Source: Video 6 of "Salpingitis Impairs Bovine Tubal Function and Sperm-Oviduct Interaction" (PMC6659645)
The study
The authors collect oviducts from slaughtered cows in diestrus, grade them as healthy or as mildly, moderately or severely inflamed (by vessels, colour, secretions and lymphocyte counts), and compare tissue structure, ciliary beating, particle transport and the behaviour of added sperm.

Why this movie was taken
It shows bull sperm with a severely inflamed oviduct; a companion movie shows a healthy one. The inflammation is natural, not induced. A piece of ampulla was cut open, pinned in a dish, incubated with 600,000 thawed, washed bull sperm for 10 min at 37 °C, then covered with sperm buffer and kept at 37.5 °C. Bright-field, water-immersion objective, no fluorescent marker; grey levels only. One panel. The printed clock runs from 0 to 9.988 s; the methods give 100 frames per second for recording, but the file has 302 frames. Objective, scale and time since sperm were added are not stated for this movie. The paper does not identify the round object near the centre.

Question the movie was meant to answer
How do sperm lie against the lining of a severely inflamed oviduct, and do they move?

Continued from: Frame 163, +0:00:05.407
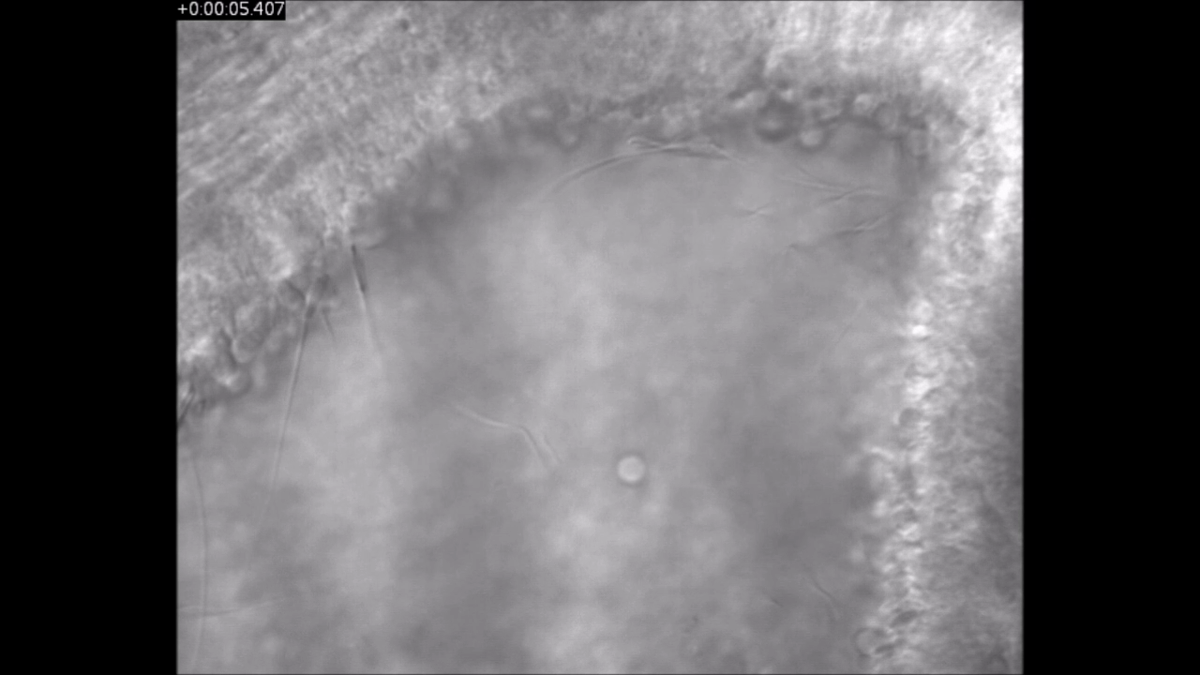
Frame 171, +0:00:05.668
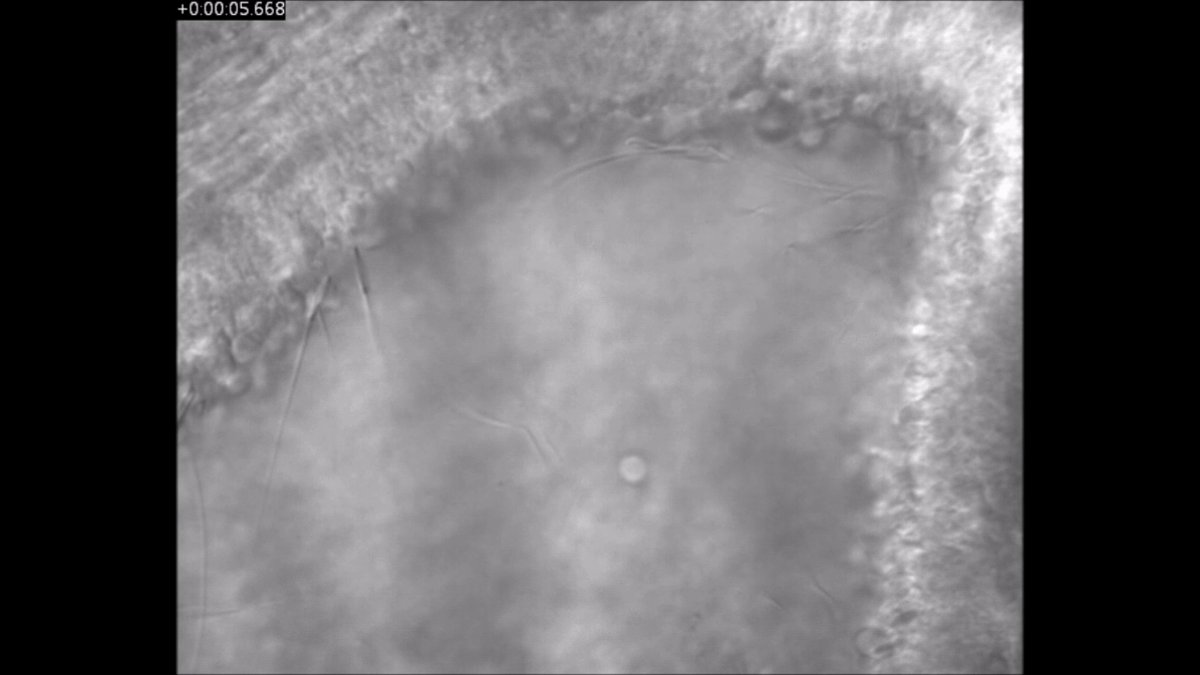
The stout sperm at the first fold is being rolled or tipped repeatedly in place. Its head-like segment goes from broad and dark to thin with a dark spot where the tail begins, broadens again, then thins at the end, all within about 0.26 s, while its epithelial end shifts only slightly. This recurrence supports the reversible roll or tilt suggested earlier. Actively swimming bull sperm also show flashing heads as they roll, so a weak beat is not excluded, but the tail stays nearly straight with no travelling bend, making cilia or surface mucus the likelier driver.

The long sperm's junction with its front segment brightens and dims, then the segment reappears as a narrow extension toward the epithelium, probably having tilted back into focus. Its tail wobbles only slightly. The two sperm change appearance at partly different moments, consistent with separate local pushes.

The kinked sperm holds its shape and the round body barely moves, so this jostling still yields little transport.

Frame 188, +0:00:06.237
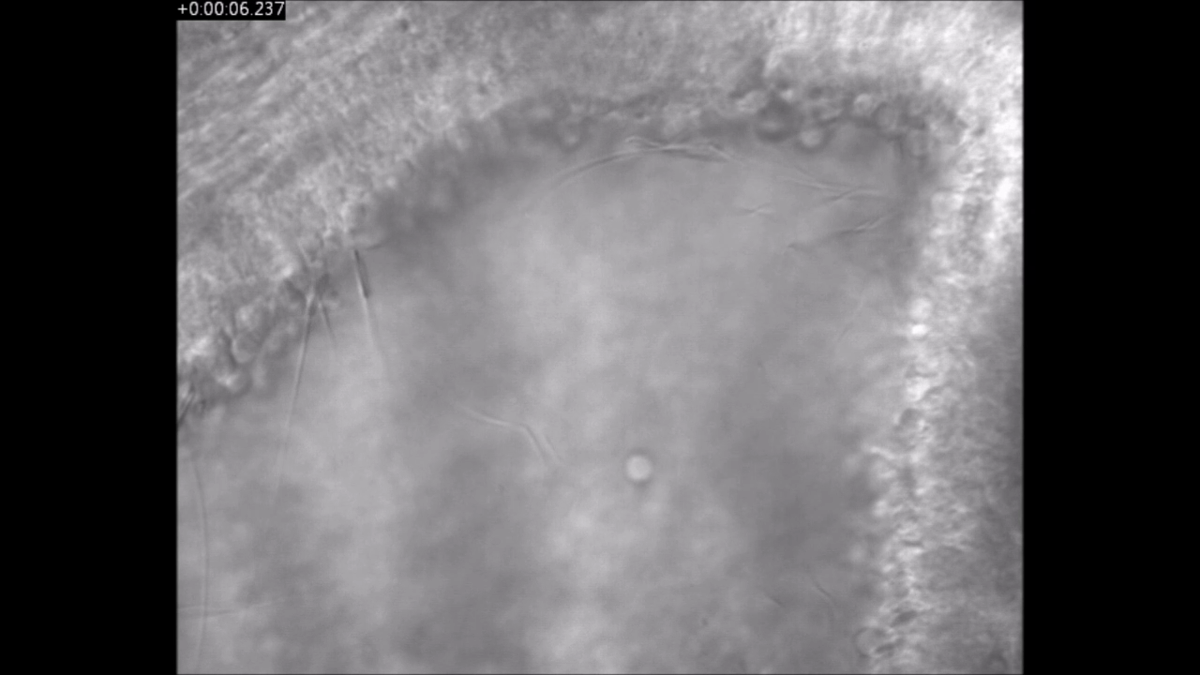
The sperm at the first fold are still being tipped back and forth, and the lumen now offers a useful contrast: the jostling reverses, while the round body creeps steadily toward the opposite fold by only about a quarter of its width in 0.57 s. Taking a bull flagellum as roughly 55 µm for scale, that is about 2 µm/s. In other work, untreated bovine ampulla carries particles at about 127 µm/s (PMC4832340), but this body lies away from the surface, so the comparison is loose.

The long sperm's head turns face-on three times, about 0.2 s apart, the last at the end of the interval, so the rhythmic push has not changed. In the later half its tail swings slightly away from the fold, still nearly straight. The stout sperm alternates between thin and broad less regularly, ending broad and a little lumenward. No bend travels along either tail, so local pushes from cilia or mucus remain likelier than swimming. The kinked sperm and those along the curved lining hold their places.

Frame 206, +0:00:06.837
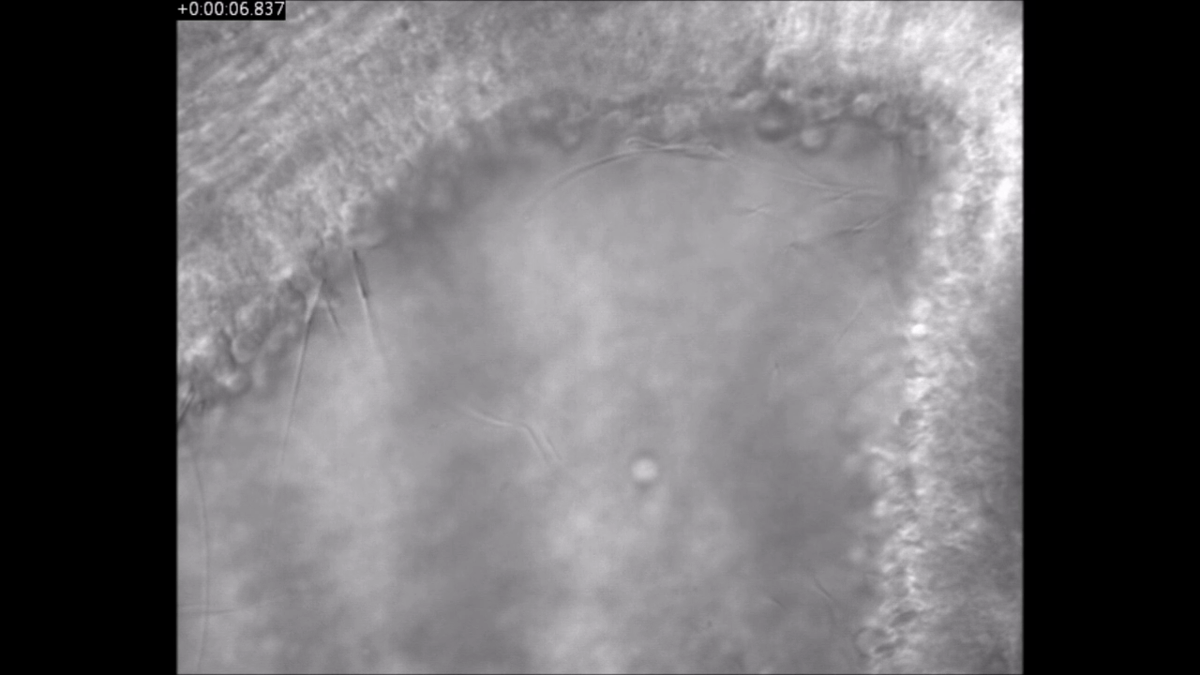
The lumen fluid beside the opposite fold is still carrying loose material slowly toward that fold. The round body continues its creep by about a fifth of its width in 0.6 s. A tiny dark particle between it and the fold drifts the same way, about two and a half times as far and at an even pace, roughly 5 µm/s. A faint thin streak trails it on the side away from the curved end, so it may be a sperm or fragment seen partly out of focus, although its identity is unclear. It travels smoothly with no visible bending wave, which favours drift over swimming.

The epithelium there keeps up its patchwise beat while larger structures stay in place. Faster drift nearer this surface would fit weak ciliary pumping, but two objects at unknown depths cannot establish a flow gradient.

At the first fold, the long sperm's head keeps turning face-on about every 0.2 s, and both tails stay nearly straight. The kinked sperm and those along the curved lining hold their places, so they are probably held, or lie in stiller fluid or mucus.

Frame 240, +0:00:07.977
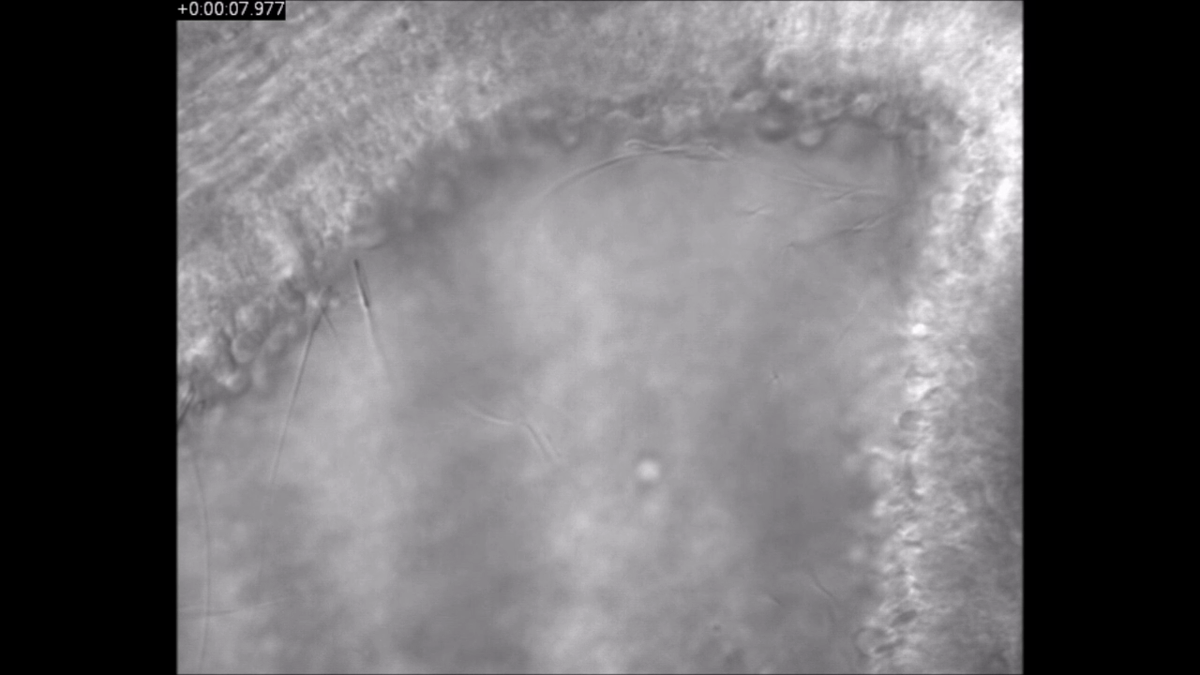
The slow drift toward the opposite fold has nearly stalled. The round body advances by only about a seventh of its width in 1.14 s. The tiny dark particle stops approaching the fold at about 7.2 s and then slides about 2 µm farther from the curved end. Flow there is therefore probably intermittent, even though patches of the fold's edge keep beating. Neither object shows that these cilia pump fluid effectively; cells beating at their own rates, out of step, would stir more than they transport.

At the first fold, the stout sperm eases about 2 µm lumenward in small steps, while the rounded epithelial cells stay put. Its head ends as a thin outline with a dark spot at the tail junction, consistent with another roll or tilt. The long sperm rocks on at its usual rate, and its tail, which had leaned farthest from the fold near the middle of the interval, swings part of the way back. Both tails remain nearly straight, so local pushes or slack in mucus are likelier than swimming. This again suggests loose contact rather than firm binding, while the kinked sperm and those along the curved lining remain in place.

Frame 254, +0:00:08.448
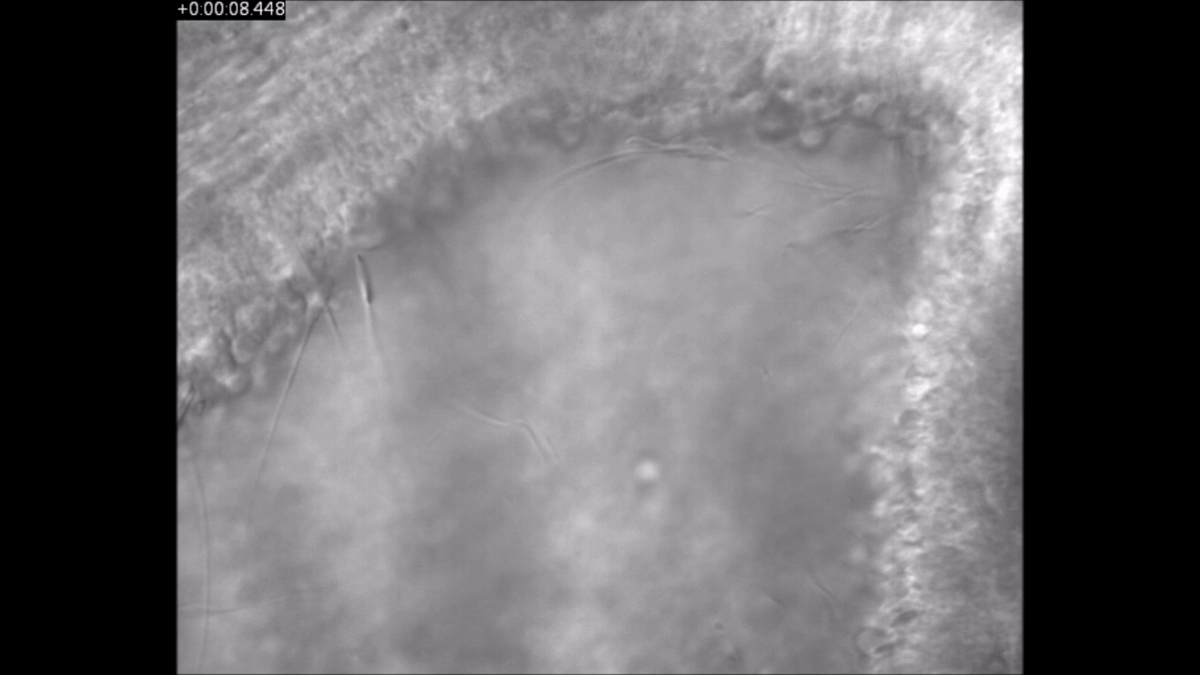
The fluid beside the opposite fold is not being pumped steadily toward it: the tiny dark particle now backs away from that fold, mostly in the second half of the interval, then also edges toward the curved end. The round body stays almost still, so this is probably a local eddy or weak back-and-forth flow. The cilia working there therefore seem poorly coordinated or too weak to sustain transport, although patches of the fold's edge keep beating.

At the first fold, the stout sperm slips back toward the epithelium, reversing part of its lumenward easing, so that movement was not progressive release. The long flagellum's free end swings about 4 degrees toward the fold, mostly between 8.1 and 8.3 s, while its head end slides a shorter way in the same direction. The tail stays straight as it swings, so it is being tilted as a rod rather than bending, and a push on the cell is likelier than a beat. The kinked sperm and the overlapping sperm along the curved lining keep their arrangement.

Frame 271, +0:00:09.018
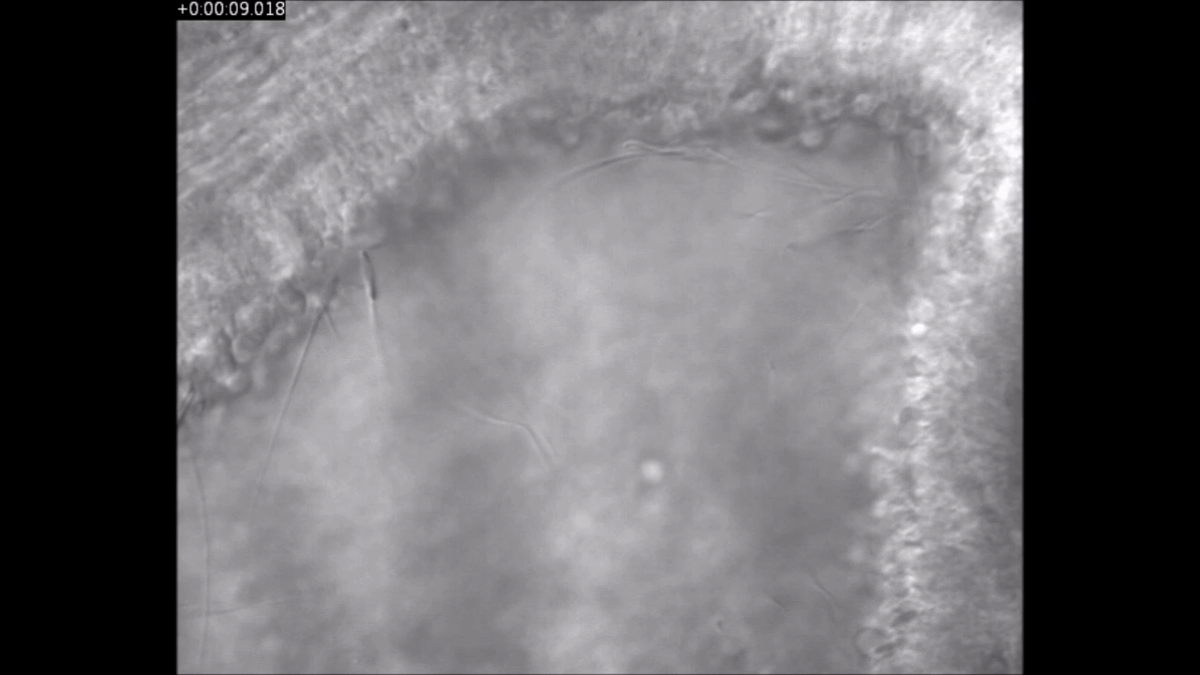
The long sperm at the first fold is still rocked at about five cycles a second, and now the whole cell also shifts. Its head turns face-on three times, about 0.2 s apart, and in the last 0.1 s lies as a clear dark line closer to its stout neighbour. The tail moves about 1 µm the same way without changing its angle, so the cell has slid sideways rather than pivoted. That fits a head resting on moving cilia or mucus better than one fixed to a cell. The stout sperm wobbles almost in place, then moves slightly toward the epithelium and the curved end. Neither tail carries a travelling bend.

The tiny dark particle has turned back toward the opposite fold, undoing part of its retreat, and the round body resumes its slow creep by about an eighth of its width. This strengthens the case for weak, fluctuating flow rather than sustained ciliary pumping. The kinked sperm keeps its place, and the flagella along the curved lining hold their arrangement.

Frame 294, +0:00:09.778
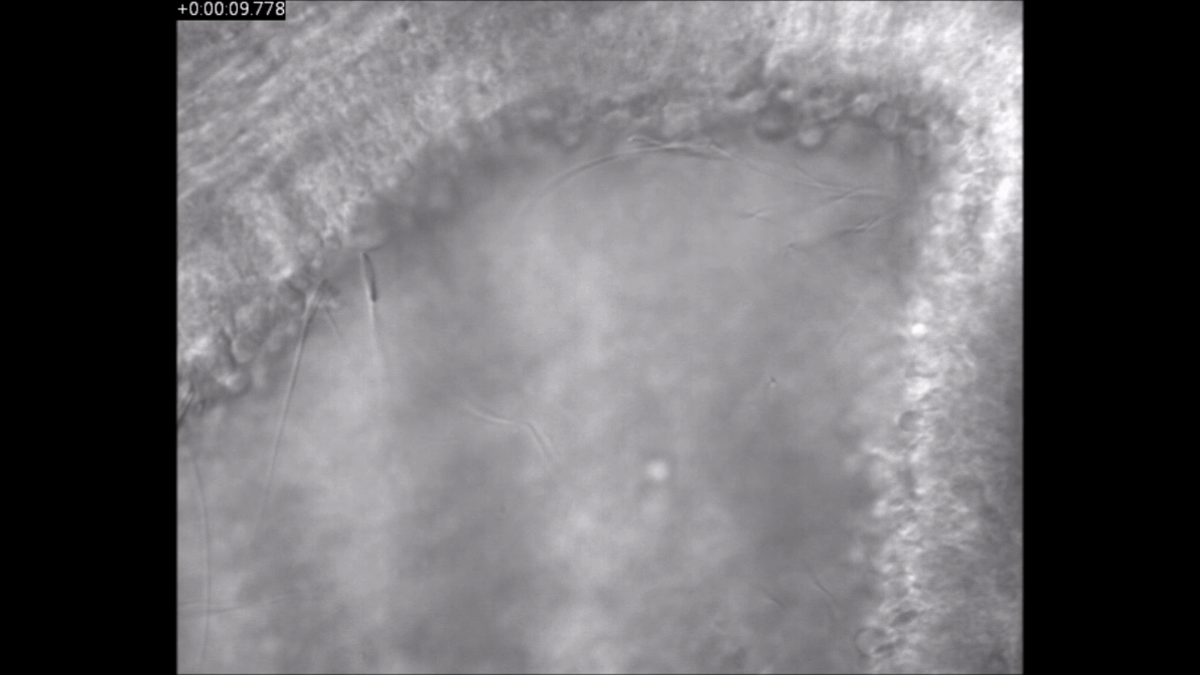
The long sperm at the first fold is still being rocked at its epithelial end. Its head goes through about three more face-on turns, at the same spacing of about 0.2 s, and ends lying back from the stout neighbour, undoing the sideways shift seen just before. Its free end meanwhile swings about 5 degrees away from the fold, so this time the cell has pivoted. The tail stays nearly straight and no bend travels along it, so passive rocking under pushes from cilia or mucus remains likelier than a beat. The stout sperm slips a little lumenward and returns.

The tiny dark particle now drifts away from the curved end, roughly parallel to the opposite fold, while the round body creeps toward that fold by about a fifth of its width. Such different paths again fit weak, local currents rather than coordinated ciliary pumping. The kinked sperm and those along the curved lining keep their shapes and arrangement.

After nearly ten seconds, these sperm lie near or loosely against the epithelium without visible self-propulsion. The movie cannot show whether inflammation, thawing or handling stopped them.

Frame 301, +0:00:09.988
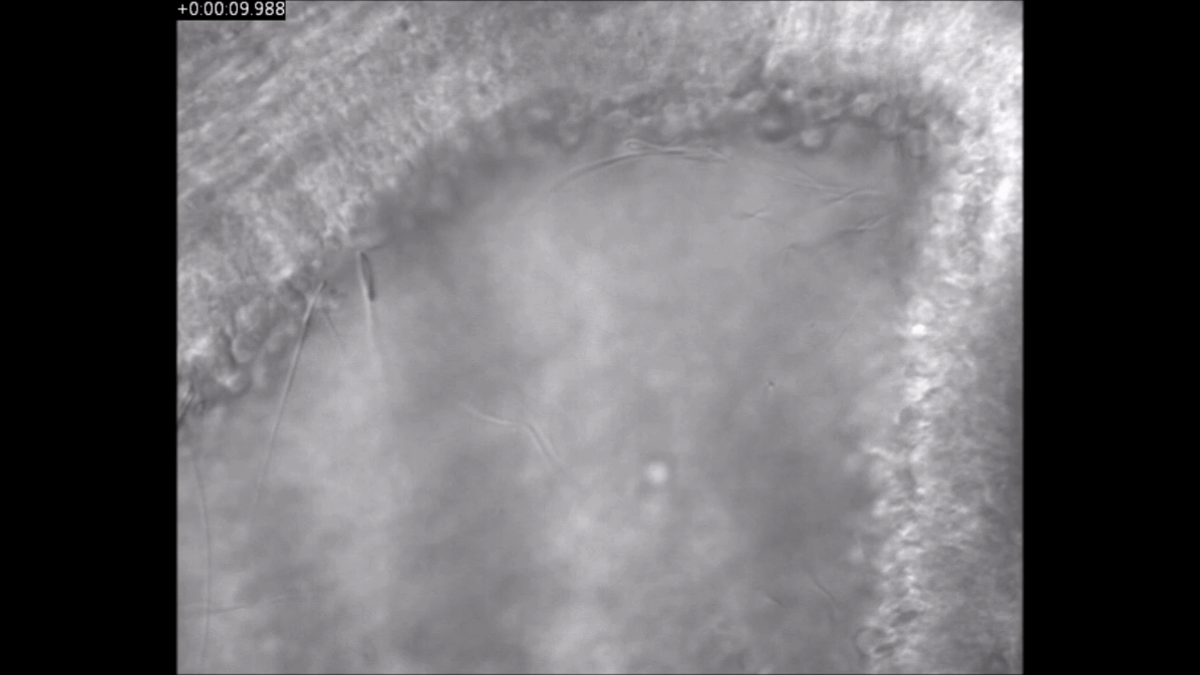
The two sperm at the first fold are rocked to the very end, each on its own timing, with no sign of swimming. The long sperm's head completes one more cycle in 0.21 s, from a broad dark face to a thin bright rod and then out of clear view and back, while its tail stays nearly straight. This is the rhythm it has kept throughout, so the driver beneath it has neither sped up nor run down. The stout sperm mostly holds its pose, then in the last 0.1 s shifts slightly toward the long one as its head broadens into an outlined shape, fitting another partial roll. Neither tail carries a travelling bend.

The tiny dark particle edges a little farther from the curved end, and the round body, the kinked sperm and those along the curved lining barely move, so the larger movements stay at the first fold.

Overall, these sperm touch or lie near the inflamed lining without visible self-propulsion. Their contact looks loose at the first fold, but the movie cannot separate weak binding from passive lodging of immotile cells.

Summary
The opened ampulla presents folds of ciliated and secretory epithelium around fluid. In healthy cattle, ciliated cells are known to hold sperm by the head while the tails beat (PMC7536416). Here the sperm lie near or against the inflamed lining with no travelling tail bend from 0 to 9.988 s. The cilia are alive: cell-sized patches of the opposite fold beat at their own rates, mostly 4 to 6 times a second (read from 3.098 s onward), though single cilia are unresolved. At the first fold, a long and a stout sperm point into the lumen. The long one rocks at about 4.9 cycles a second throughout, its flat head turning face-on about every 0.2 s while its tail moves as a stiff rod. Slower swings add to this: toward the fold by 2.068 s, again at about 4.1–4.35 s, away by 6.237 s and back by 8.448 s. The stout one rolls or tips less regularly (5.307–5.668 s), eases lumenward by 7.977 s and slips back by 8.448 s. Cilia probably push both. The kinked sperm and those along the curved lining keep their arrangement, the latter trembling slightly. The round body drifts less than two of its widths overall, crossing the focal plane at about 1.4–1.7 s, and a small particle reverses (8.448–9.018 s), suggesting weak, fluctuating flow.

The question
The movie answers this partly. The sperm lie in mixed postures: at least two project from the first fold with the head toward the epithelium, several lie nearly parallel to the curved lining, and one kinked cell sits out in the pocket (0 s, unchanged at 9.988 s). They show no visible swimming. The movement at the fold is rhythmic, reversible rocking of nearly straight tails, unlike the healthy companion movie, where tails visibly bend; a feeble beat cannot be excluded. Contact there looks loose, but specific binding cannot be told from lodging. This movie alone cannot assign the stillness to inflammation rather than thawing or handling.

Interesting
The kinked sperm stays put while the round body nearby drifts. Mucus, exudate or the pocket's floor could hold it. In healthy ampulla, sperm that are already immotile are flushed away by ciliary flow (PMC7536416), so the sperm resting here either bound first and then stopped, or met flow too weak to remove them. Confidence is low; mucin staining, tracer beads and focal stacks would test this.

Neighbouring epithelial patches beat at different rates, and the sperm rock at similar ones, while mid-lumen flow stays weak. Cilia may survive but pump poorly because they are out of step, sparse or loaded with mucus. Untreated bovine ampulla in other work beats about 17 to 20 times a second (PMC4832340), but some patches in the healthy companion movie read nearly as slow as these, so slowness is not clearly due to inflammation. Confidence is moderate for cilia as the driver and low for why flow is weak. Faster, higher-magnification imaging of cilia with beads, before and after washing away mucus, would help.

Rounded cells bulge from the lining, and a smooth, refractile round body about 6 µm wide drifts and changes depth. These could be secretory protrusions, shedding epithelium or immune cells, and the body could instead be a droplet. Confidence is low, because a healthy diestrous lining might look similar. Epithelial, leukocyte, viability and lipid stains, with stage-matched healthy tissue, would separate them.

